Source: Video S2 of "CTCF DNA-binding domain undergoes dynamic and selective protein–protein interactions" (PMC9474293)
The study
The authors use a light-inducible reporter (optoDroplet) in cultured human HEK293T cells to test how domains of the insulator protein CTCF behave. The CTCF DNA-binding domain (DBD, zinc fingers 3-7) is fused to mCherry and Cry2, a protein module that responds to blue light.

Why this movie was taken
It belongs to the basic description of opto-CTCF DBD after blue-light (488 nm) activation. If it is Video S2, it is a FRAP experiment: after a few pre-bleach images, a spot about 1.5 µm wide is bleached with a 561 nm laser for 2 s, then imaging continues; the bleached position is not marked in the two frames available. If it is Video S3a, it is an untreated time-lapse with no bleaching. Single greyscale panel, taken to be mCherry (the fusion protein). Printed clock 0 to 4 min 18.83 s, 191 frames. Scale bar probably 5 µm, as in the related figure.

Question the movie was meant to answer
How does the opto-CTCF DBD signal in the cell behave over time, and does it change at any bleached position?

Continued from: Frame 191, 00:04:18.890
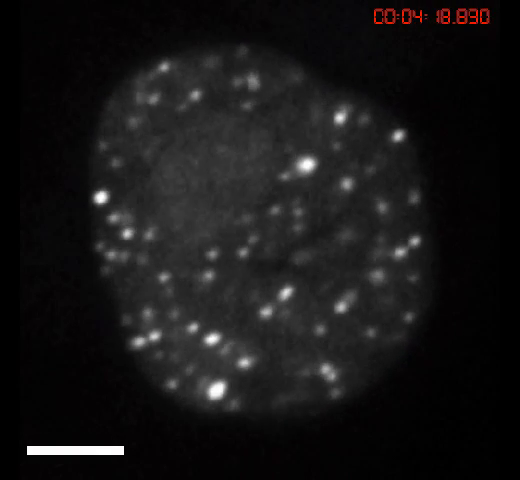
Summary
Blue light makes Cry2 self-associate, multiplying contacts between CTCF DBD molecules that can probably still hold chromatin. The fusion protein was already in dozens of foci at 0 s, above a dim dispersed pool. Two large clusters, one beside the presumed nucleolus and one at the lower nuclear edge, lost over 80% of their mCherry signal between 2.6 and 17.8 s while an unbleached cluster did not change, as expected from targeted bleaching. Both then refilled in place. The nucleolar cluster reached about a third of its pre-bleach signal by 0:31, half by about 0:56, three quarters by 1:08 and its full starting level by about 2:42, unevenly. The lower one recovered mostly between 0:57 and 1:41 and ended at least 1.6 times brighter than before. Bright molecules from the dispersed pool probably replaced bleached ones.

Meanwhile the nucleus rocked by 1-3 degrees, reversing repeatedly, and deformed. Most foci kept their neighbours, so chromatin or crowding probably restrains them. Touching pairs often separated again; one lower-interior pair probably fused around 3:14-3:30.

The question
The movie largely answers this. Most DBD foci persist for over four minutes, moving with the nucleus and flickering as it tilts, and the signal does change at bleached positions: it disappears at two sites and returns over tens of seconds to minutes. The selective loss across the imaging pause identifies this as the FRAP movie; another movie of the study, apparently the untreated time-lapse, shows many nuclei without such a loss. Identity of the returning clusters is secure, since each grows from a faint remnant among the same neighbours. Exchange is therefore likely and extensive. The exact rate and mobile fraction stay uncertain: the first seconds after the bleach were not imaged, both clusters jumped together at 0:55-1:08 as if refocused, and their cores later saturated the display.

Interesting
First, the lower cluster changes from irregular at 0:00 to compact and much brighter by 2:12, whereas an unbleached cluster gained only about 20%. It may be growing or rounding while it exchanges, so recovery could include net recruitment. Confidence is low to moderate because focus matters; z-stacks with an unbleached control cluster and varied blue-light dosing would test it.

Second, the presumed nucleolus contains dispersed DBD signal but almost no foci throughout. Clustering may need chromatin contacts as well as Cry2. In other work, mCherry-Cry2 alone stays diffuse (PMC13604679) and CTCF's zinc fingers mediate its clustering on DNA (PMC11194110). The exclusion is clear, its cause a guess; a nucleolar marker and zinc-finger mutants that cannot bind DNA would test it.

Third, most foci that touch separate within seconds, as below the centre at 3:19-3:29, yet one joined pair became compact, kept about 85% of the partners' summed signal and stayed single for about 50 s. Tethering may limit contact rather than forbid coalescence, as at telomeres (PMC8988007). Confidence is moderate, since overlap in depth mimics contact; fast 3D tracking with rotation subtracted, in wild-type and DNA-binding mutants, would test it.

